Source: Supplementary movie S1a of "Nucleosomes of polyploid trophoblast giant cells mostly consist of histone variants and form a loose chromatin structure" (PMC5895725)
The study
The authors use cultured mouse trophoblast stem cells (B6TS4 line, from a C57BL/6N blastocyst), induced to differentiate towards trophoblast giant cells, a placental cell type, by withdrawing FGF4 and heparin. They ask which histones the cells use and how their chromatin is organised during differentiation.

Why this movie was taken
To follow chromatin in single living cells. The cells stably express the core histone H4 fused to GFP (green), so the signal reports where H4, and so chromatin, lies in the nucleus. No knockdown or drug treatment is described for this film. It is a single-panel confocal time-lapse (100x objective) of one field, started two days after induction and run for 96 h (days 2 to 6). Images were taken every 30 min, but the file has only 92 frames, so each frame probably represents about 1 h (not stated). No clock or scale bar is visible in the first and last frames. A companion film, S1b, was recorded in the same way.

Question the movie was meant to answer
How do the nuclei and the distribution of H4-GFP within them behave over these four days of differentiation?

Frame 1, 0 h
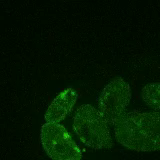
These mouse trophoblast stem cells lost FGF4 and heparin two days ago, the signals that keep them dividing as stem cells. In other work, such cells leave the mitotic cycle and become trophoblast giant cells by endoreduplication, copying their DNA repeatedly without dividing, so that nuclei and genome enlarge together. Each round needs new histones to package the DNA. H4 sits in every nucleosome, so H4-GFP maps chromatin density, and the film asks whether that packing changes as the nuclei mature.

About six nuclei lie close together, probably at a colony edge beside cell-free space, and all look like interphase: smooth oval outlines, with no condensed chromosomes or mitotic figures. The two nuclei at the outer edge hold the brightest H4-GFP foci, several against the nuclear periphery, which are probably chromocentres, the clustered pericentromeric heterochromatin typical of mouse cells. Their larger neighbours have fainter foci in a more even, dimmer signal, and H4-poor hollows that are likely nucleoli. This mixture suggests that the cells are not in step, although differing transgene expression or focal plane could also contribute. Nuclear size alone cannot establish ploidy. A small H4-positive body beside the lower nuclei may be a micronucleus or chromatin fragment.

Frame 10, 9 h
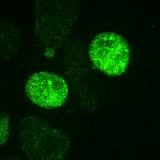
At least one cell in this field has probably divided, so two days without FGF4 have not taken every cell out of the mitotic cycle. One nucleus, recognisable by its peripheral H4-GFP foci, swelled and brightened from about 2 to 6 h, as expected if it was copying its DNA and loading new histone. By 7 h it was gone, and two small, dense H4-GFP masses of similar size and brightness lay equally far on either side of its place, as sister nuclei do when mitosis has just ended. Chromosome separation fell between frames, so arrival of two other cells remains possible. At about 2 h, two compact, ragged-edged H4-GFP masses elsewhere were probably mitotic chromosomes, though dying cells could look similar.

By 9 h the presumed daughters have nearly doubled in section, with mottled chromatin around probable nucleoli, as expected when chromosomes unpack and nuclei re-expand. Their H4-GFP dimmed as they spread to 8 h but then rose again by about a third, so focus, or how much of the nucleus lies in the plane, probably contributes. Both also outshine the presumed mother, which division alone does not explain. A small H4-positive body lay beside the mother from about 4 h and is still near the pair. The field shifted early, so these nuclei cannot be matched to those at 0 h.

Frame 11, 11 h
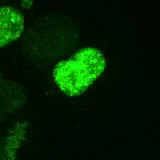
Another cell, at the colony edge, now appears to be in mitosis, further evidence that some cells still divide after FGF4 withdrawal. Its H4-GFP forms a ragged bar with arm-like projections and no smooth nuclear outline, as expected of condensed chromosomes on a metaphase plate seen edge-on. This makes a mitotic reading of the masses at 2 h more plausible, though separation of the chromosomes is not yet visible.

The bright, two-lobed nucleus nearby is probably one of the presumed daughters with a notch in its outline. Its section is only about 1.2 times that of either daughter at 9 h, well short of the two together, and the other daughter can be accounted for: a bright nucleus at the colony side keeps the small H4 body nearby and a focus beside a nucleolus-like hollow, much like one daughter at 9 h. H4-GFP is strong across the whole of the lobed nucleus, so two closely overlapping nuclei or a binucleate cell cannot be excluded. Fusion is not shown. The cells have shifted relative to each other, so the match is uncertain.

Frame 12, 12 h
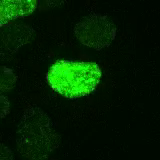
The bright, lobed nucleus now lies inside one compact outline. The notch that separated its lobes has almost gone, yet the area covered and the total H4-GFP in the section are nearly unchanged, and the signal is near saturation on one side. A single lobed nucleus turning or rounding up explains this more simply than two nuclei sliding over each other, which should have covered less area as they overlapped further. Two overlapping nuclei remain possible, and nuclear fusion is not shown. The straight upper edge may come from movement during the scan rather than real flattening. The chromatin stays mottled within a continuous border, so this looks like interphase, not mitosis.

The metaphase-like bar is no longer visible. Smooth, dim interphase nuclei occupy the region, and two small ones along the colony side could be its daughters. However, the surrounding nuclei have also rearranged, so the cell may simply have left the field or focal plane. Completion of that division therefore remains unproven.

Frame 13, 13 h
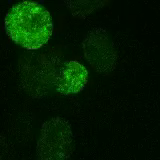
The bright H4-GFP mass has given way to one smaller, dimmer interphase section, probably because the lobed nucleus has moved or tilted so that the focal plane cuts less of it. Two overlapping nuclei coming apart would also leave one smaller nucleus, but no second bright partner is visible beside it. H4 in nucleosomes turns over slowly, so losing this much signal in about an hour is more likely a change in focus or position than chromatin being lost. The part still in view has bright foci around an H4-poor, probably nucleolar hollow. Its flank facing a large, dim neighbour is ragged and fades gradually, as expected where the nucleus leaves the plane, though movement during the scan could add to this.

The large bright nucleus only partly in view at 12 h has probably moved in fully, as most neighbours shifted the same way. It is nearly circular, with mottled chromatin surrounding a wide H4-poor region, probably one or more nucleoli. No mitotic figure is visible, and its large size alone does not show endoreduplication.

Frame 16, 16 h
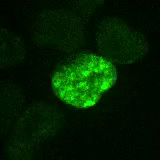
The cells are probably still in interphase, and the main change is which slice of a chromatin-rich nucleus is in focus. The bright nucleus beside two dim neighbours vanishes at 14 h, returns as an irregular sliver at 15 h, and fills out by 16 h. Since those neighbours keep roughly their positions around it from 15 to 16 h while the field shifts, it is probably one nucleus, moving in depth rather than growing several-fold in an hour.

In this fuller section, H4-GFP forms coarse foci, probably chromocentres, around an H4-poor, probably nucleolar hollow, with dense patches flanking a notch in the outline. This fits the lobed nucleus seen at 11 h, cut at different depths.

The round nucleus, now probably out of view, carried a small H4-positive bud at 14 h and had a separate-looking body beside it at 15 h. A similar body already lay beside what is probably the same nucleus at 11 h, and near its presumed mother before the division at 7 h. A lasting micronucleus, as mis-segregated chromatin would leave, is therefore likelier than fresh budding, although the match is uncertain.

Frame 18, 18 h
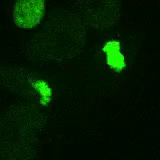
A cell about two and three-quarter days after FGF4 withdrawal has most likely just split its chromosomes, the clearest sign yet that division continues alongside differentiation. At 17 h the large, notched nucleus was still in interphase, with chromocentre-like foci inside a smooth border. By 18 h it is gone, and two compact H4-GFP masses lie about one nuclear length apart on either side of where it was. They are roughly parallel, with their long axes nearly perpendicular to the line joining them, as expected of sister chromosome sets in late anaphase or telophase. H4 stays on the DNA as it condenses, so the signal nears saturation.

This favours the 16 h reading of one lobed nucleus. Metaphase was not caught, so two separate mitotic or dying cells remain possible. One mass looks smaller and dimmer, probably from tilt or focus, though unequal segregation cannot be excluded. No chromatin bridge is visible, and cytokinesis cannot be judged. A nucleus entering the field is still in interphase.

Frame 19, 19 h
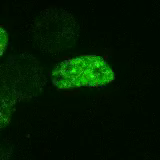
The two chromatin masses seen at 18 h have most likely decondensed into interphase daughter nuclei, which supports reading them as sister chromosome sets rather than dying cells. The field has shifted, but the bright interphase neighbour and two dim nuclei keep roughly their places around the pair. By that match, the larger mass is now the elongated nucleus at the colony edge, and its presumed sister is the mottled nucleus cut off by the field border.

The fully visible daughter covers roughly three times its earlier area within a smooth outline, as expected when chromosomes unpack and a nuclear envelope re-forms. H4-GFP drops from near saturation because the same chromatin is spread out, so histone loss need not be involved. Small foci, probably chromocentres, lie among H4-poor pockets where nucleoli may be rebuilding. A cleft marks the end facing the sister.

No H4-GFP bridge is visible, but cytokinesis and equal segregation remain untested.

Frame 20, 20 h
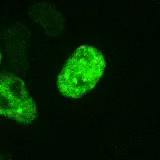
The presumed daughter nucleus is probably settling into early interphase. Its outline has changed from elongated and angular to a smooth oval, the cleft at one end is gone, and its area has grown only slightly after the large expansion of the previous hour. Slower expansion would fit most chromosome unpacking being finished, though a tilted nucleus cut at a new depth could also look rounder. H4-GFP is brighter without any shrinkage, so a better-centred focal slice is more likely than compaction. Chromocentre-like foci still border an H4-poor, probably nucleolar pocket.

The neighbour entering from the colony side is probably the mottled nucleus at the border at 19 h, because it keeps much the same distance and direction from the followed nucleus. That position still fits the sister. Its organisation fits less well: it has two wide, sharply bounded hollows, probably large nucleoli, with a bright focus nearby and dimmer chromatin, as an older interphase nucleus might. A section near the edge of the nucleus would also look dimmer, so kinship stays open. The dim nuclei moved differently, so cells are shifting relative to one another.

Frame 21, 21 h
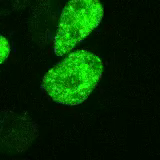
The presumed daughter nucleus now has an equally bright partner, and both are in interphase. The oval nucleus is more likely the daughter followed at 20 h, because it keeps the same tilt and much the same place relative to a dim neighbour and to the bright nucleus at the colony side. The tapered nucleus touching or nearly touching it, cut off by the field border, is then the newcomer. The reverse match remains possible, since the tapered nucleus also has a chromocentre-like focus beside an H4-poor, probably nucleolar pocket.

The newcomer occupies cell-free-looking space at 20 h, so it probably migrated in or came into focus. A new division is unlikely, since both nuclei are already full-sized and smooth-edged only an hour later. Similar brightness fits sisters inheriting similar amounts of H4-GFP. The mottled neighbour, the other candidate, has left its place on the colony side and could even be the newcomer, but it would have had to move about two nuclear lengths within an hour. The oval nucleus is slightly less even in outline and its hollow is wider, perhaps through crowding, movement or a new tilt; its chromatin shows no recondensation.

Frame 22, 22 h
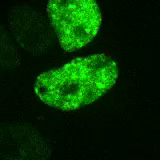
Both bright nuclei remain in interphase while their shapes change, probably because their cells are spreading or shifting against each other. The fully visible nucleus has stretched from a broad oval into a longer one, and its section covers roughly a quarter more area. One hour is short for that much growth, so flattening, tilt or a new focal depth is likelier than DNA replication, although some continued expansion after mitosis could contribute if it is a recent daughter.

Its central H4-poor hollow, probably a nucleolus, is now more sharply bounded. A small H4-poor pocket appears at the narrow end, and a compact bright focus, probably a chromocentre, stands out toward the other. Nucleoli do coalesce after division in other cells, but a better-centred slice would look the same.

A clear gap now separates the pair, so they are two distinct nuclei in this plane. The partner's tapered end has broadened as they parted, which fits crowding or tilt, and it keeps its hollow with flanking foci. Kinship remains unproven.

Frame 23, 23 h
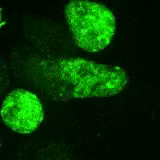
The elongated nucleus has probably tilted within its cell, so that the focal plane now cuts only part of it. Its outer end keeps the bright chromocentre-like focus, while H4-GFP on the colony side fades to a faint, speckled extension. Nucleosomal H4 is too stable for half a nucleus to empty in an hour, so chromatin loss is unlikely, although part of the faint signal may come from a dim neighbour lying beneath. This supports the 22 h reading that its stretching reflected shape or tilt more than growth.

Its tapered partner is now wholly in view, a single smooth nucleus with the same hollow and flanking foci. A compact, nearly circular nucleus with dense H4-GFP and an off-centre, probably nucleolar hollow has appeared nearby. Its smooth border indicates interphase, so migration or refocusing is likelier than an unseen division. A bright fragment with an arm-like projection enters beside the dim nuclei; it could be mitotic chromosomes, but too little is visible to tell.

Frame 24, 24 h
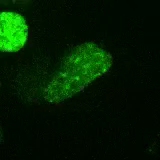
The cells have rearranged so much within an hour that motility, a field shift or both must explain most of the change, and no division is visible. The remaining elongated nucleus is probably the one that looked tilted at 23 h, turned obliquely and now lying flatter. Its H4-GFP runs along its whole length, about equal to the earlier bright part plus its faint extension, which supports tilt over chromatin loss. Its signal is dimmer, with small separate foci, probably chromocentres, standing out from finer chromatin, and one H4-poor, perhaps nucleolar pocket flanked by foci. A new focal slice could expose this pattern without any reorganisation.

Identity is uncertain: if the whole field moved, this could be a newcomer, with the bright nucleus at the border being the former tapered one. That nucleus also resembles the compact round one in size and brightness. Its dense H4-GFP has H4-poor clefts, but its smooth outline favours interphase. The possible mitotic fragment is gone and remains unresolved.

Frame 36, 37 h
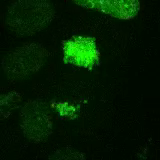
A large nucleus has probably left interphase and condensed its chromosomes, showing that some cells still enter mitosis about three and a half days after FGF4 withdrawal. If it is the nucleus followed since 24 h, it rounded up, curved into a crescent beside a dim neighbour by 28 h, then filled out. Its section at 35 h is about 30% larger than when it was round at 26 h, which fits growth and DNA replication before division, though depth also matters. H4-GFP foci coarsened by 33 h, probably as chromocentres clustered or came into focus.

By 37 h that nucleus is gone. A near-saturated, ragged mass and a smaller, dimmer one lie on either side of roughly its place, with a tiny H4-positive body beside the smaller. Unequal anaphase with a stray chromosome is possible, but so are a tilted section, misaligned chromosomes, two separate cells or death. A compact, ragged mass at 28 h may mark another mitosis. The dim neighbours remain in interphase.

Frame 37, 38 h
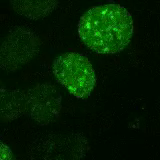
The two ragged chromatin masses seen at 37 h have probably unpacked into interphase daughter nuclei, so division now looks likelier than cell death. Allowing for the shift of the dim neighbours, an oval nucleus lies roughly where the smaller mass was, and a larger round one lies farther out than the bigger mass would predict. Both have smooth outlines, as expected once a nuclear envelope re-forms. H4-GFP has fallen from near saturation to moderate levels as it spreads over a wider area, with separate bright foci, probably chromocentres, reappearing in finer chromatin.

The two nuclei have similar brightness and texture, so the apparent fivefold expansion of the smaller mass suggests that tilt or focus exaggerated the earlier inequality. The round nucleus still has about 1.6 times the section area, so unequal segregation remains possible. It could instead be the elongated neighbour, now reoriented, since that nucleus is no longer identifiable. The tiny H4-positive body is not visible beside either nucleus, and its fate is unknown.

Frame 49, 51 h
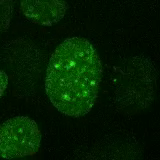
The followed nucleus, probably the smaller daughter from 38 h, is growing through a long interphase, as a cell would when preparing another division or starting endoreduplication. Its section enlarges quickly by 40 h, then steadily from 42 h to about 1.7 times that size at 51 h, with a smooth outline and no mitotic figure; over the whole interval since 38 h it grows about 2.5-fold. DNA replication is plausible, but flattening would also widen the section, and ploidy was not measured. Having overtaken the round partner's 38 h size, it weakens the case for unequal segregation.

Early mottled chromatin resolves by 42 to 46 h into fewer, distinct H4-GFP foci, probably chromocentres clustering after mitosis, on a smoother background. By 51 h small foci are more numerous again, so focal depth may contribute. The dimmer signal fits H4 spread over a larger nucleus, or bleaching.

At 46 h a neighbour shows bright, ragged clumps, possibly mitotic chromosomes; smooth nuclei already lie nearby at 47 h and could be its daughters. A tiny H4-positive body reappears beside the followed nucleus, but its origin is unknown.

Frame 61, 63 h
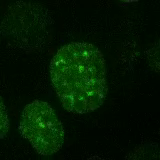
The followed cell, probably the smaller daughter from 38 h, stays in interphase and has stopped visibly enlarging, as might be expected in a prolonged cycle or after leaving the mitotic one. It has now gone about 25 h without dividing. Its section fluctuates with shape and ends no larger than at 51 h, so the earlier growth has not continued in this plane. Endoreduplication remains possible, because area does not measure DNA.

From 53 to 55 h the nucleus indents into a bean shape on the flank facing a dim neighbour, then largely rounds out by 63 h. Cytoskeletal pressure or crowding probably bends it reversibly. A smaller neighbour is likewise deeply notched at 61 h and recovers much of its outline by 63 h.

Several H4-GFP foci keep their relative positions from 51 to 57 h, suggesting stable chromocentres. They look coarser and more peripheral by 59 to 61 h, but are scattered again at 63 h, so rotation or focus is likelier than lasting reorganisation. No mitotic figure is visible in any nucleus.

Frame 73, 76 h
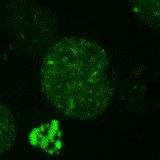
The followed nucleus, probably the smaller daughter from 38 h, has become about half as wide again in section without dividing, but mostly in one step. Its section rises modestly from 67 to 70 h, a waist on one flank at 64 to 66 h having filled out, then widens by about a third between 73 and 74 h and holds that size to 76 h. The H4-GFP pattern spreads apart by nearly the same factor while its mean signal drops by about a sixth. Flattening of the nucleus is therefore likelier than that much new DNA and histone in an hour, though a new focal slice could contribute. Endoreduplication remains possible, but DNA content was not measured.

The same step changes the chromatin texture: fewer than 20 fairly strong foci, probably chromocentres, become about 30 smaller ones in dimmer, finer chromatin. Chromocentres may be dispersing, or a flatter nucleus may bring more of them into the plane. A few elongated foci keep their places, so reorganisation is incomplete.

A neighbouring cell behaves quite differently. Its smooth interphase nucleus at 70 h is replaced by 71 h by a smaller, near-saturated clump of rod-like chromatin, with a small H4-positive body nearby until 74 h. This suggests entry into mitosis, but the clump persists to 76 h without visible separation, whereas the masses at 37 h unpacked within an hour. Mitotic arrest or death is therefore likelier than normal division.

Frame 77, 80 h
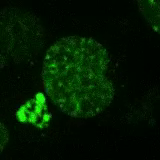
The neighbour's condensed chromatin now looks more like that of a dead or dying cell than of one held in mitosis. More than 9 h after it appeared, its H4-GFP rods, knobs and gaps keep almost the same arrangement from 76 to 80 h, whereas a working spindle would be expected to keep shifting chromosomes. One rod end swells into a rounded knob, as condensed chromatin may do when it aggregates during death, but the mass does not break up, so prolonged arrest remains possible. The clump moves as a unit until it nearly touches the followed nucleus, perhaps carried passively; uptake by that cell is only a guess.

The followed nucleus stays in interphase without clear further growth, while the notch on its flank opposite the clump deepens, so the clump is not pressing it in. Small H4-GFP foci stay numerous, with somewhat more standing out than at 76 h, and two elongated foci persist while a third fades. The finer pattern has now lasted about 6 h since the nucleus widened, so a momentary change of focus is unlikely to be its whole cause. A nucleus that simply stays flatter would look the same, so lasting heterochromatin loosening is not shown.

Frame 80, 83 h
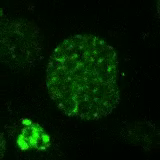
The condensed cell now looks still more likely to be dead or dying, because its chromatin has begun to fragment. The knob that swelled at one rod end by 80 h is an almost detached oval body at 81 h, then tilts and settles beside the clump by 82 to 83 h. The remaining H4-GFP rods and gaps barely rearrange, so no spindle appears to be moving them. Limited break-up fits a dying nucleus, although a link outside the focal plane cannot be excluded. The clump has also moved away from the followed nucleus, which weakens the 80 h guess of uptake.

The followed nucleus stays in interphase. Its notch becomes shallower from 81 h and is nearly gone by 83 h, so the indentation was again reversible, probably from changing cytoskeletal or neighbour pressure. Its slightly larger section may simply reflect this rounding. One elongated H4-GFP focus persists as a longer, curved thread, supporting stable heterochromatin seen at varying depth. The tiny body outside the former notch is of unknown origin.

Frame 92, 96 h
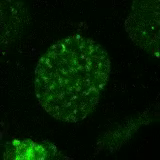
The followed nucleus ends the film still in interphase, about 58 h after its presumed birth. Its section has not clearly grown since 83 h, so any later genome copying would have to be inferred from something other than area.

It has probably rotated within its cell: a short rod of H4-GFP near one edge and the curved thread both move about 35 to 40 degrees in the same direction. The thread looks like two foci by 85 to 88 h and fades later, whereas the rod brightens, so slight tilt probably changes which heterochromatin is in focus. Foci remain numerous and scattered, without lasting compaction or loosening. The notch returns by 85 h and stays on much the same flank as the chromatin turns, suggesting pressure from outside.

The condensed cell sheds no further obvious fragments, but its rods blur into mottled signal by 92 to 96 h. Dying chromatin may be degrading, though the dim H4-GFP beside it could be an overlapping neighbour. A large, dim nucleus entering has a few sharp foci, so cells still differ.

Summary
After FGF4 and heparin withdrawal, trophoblast stem cells shift from dividing to copying their DNA without mitosis, because p57 blocks the mitotic kinase CDK1 [PMC2697143]. Here the shift was staggered. The film probably follows one line of cells: a nucleus gave way to two compact chromatin masses by 7 h, a presumed descendant did so at 18 h and another at 37 h, and each time smooth interphase nuclei followed within an hour or two. A separate metaphase-like plate appeared at 11 h.

One presumed daughter then stayed in interphase from 38 to 96 h. Its section grew about 2.5-fold by 51 h (1.7-fold of this after 42 h), plateaued to 63 h, widened by about a third in a single hour at 74 h, and gained little afterwards. Mottled H4-GFP resolved into discrete foci, probably chromocentres, by 42 to 46 h; from 74 h they were smaller and more numerous in a dimmer nucleus. From 71 h a neighbour's chromatin stayed condensed and later fragmented, so that cell was probably dying.

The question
The movie answers this partly. It shows (38 to 96 h) that one nucleus can enlarge without visible division while keeping a smooth border, as expected of giant-cell differentiation. Its H4-GFP goes from mottled, through fewer than 20 fairly strong foci (51 to 73 h), to 30 or more small, scattered ones that last to 96 h. This may mean more dispersed heterochromatin. However, the change came in the same hour as the widening at 74 h, when the pattern spread apart as if the nucleus flattened, so shape and focal depth matter, and dimming could be dilution or bleaching. In the companion film, recorded the same way, the nucleus in view at the end keeps a few strong foci, so fine dispersal may not be general. Endoreduplication, histone loss and a population-wide trend are not shown; DNA measurements, z-stacks and more cells are needed.

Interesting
The presumed divisions at 7, 18 and 37 h, followed by about 58 h of interphase, suggest a cycle that lengthens before mitosis stops. Division more than three days after induction is notable, since elsewhere under 1% of cells were in mitosis three days after FGF4 loss [PMC4029599]. I am fairly confident of the divisions at 18 and 37 h, less so of the lineage, because nuclei were out of focus or hard to match at 13 to 15 h and 20 to 24 h. Live PCNA or FUCCI reporters, with DNA content measured afterwards, would test it.

A neighbour condensed its chromatin by 71 h and never visibly separated it; a knob nearly detached at 81 h. A failed mitosis ending in death is plausible, but direct death is too. I am fairly confident it was not a normal division. Tubulin and caspase reporters, with phospho-H3 staining, would distinguish them.

The followed nucleus was repeatedly notched (53 to 55, 64 to 66, 80 and from 85 h), and after 83 h its chromatin turned by nearly 40 degrees while the notch kept its flank. Outside pressure, perhaps cytoskeletal, could explain this and the sudden widening at 74 h; I am confident of the notch and turning in this plane, less so of the cause. Imaging actin, microtubules and lamin in z-stacks, then perturbing the cytoskeleton, would test it.

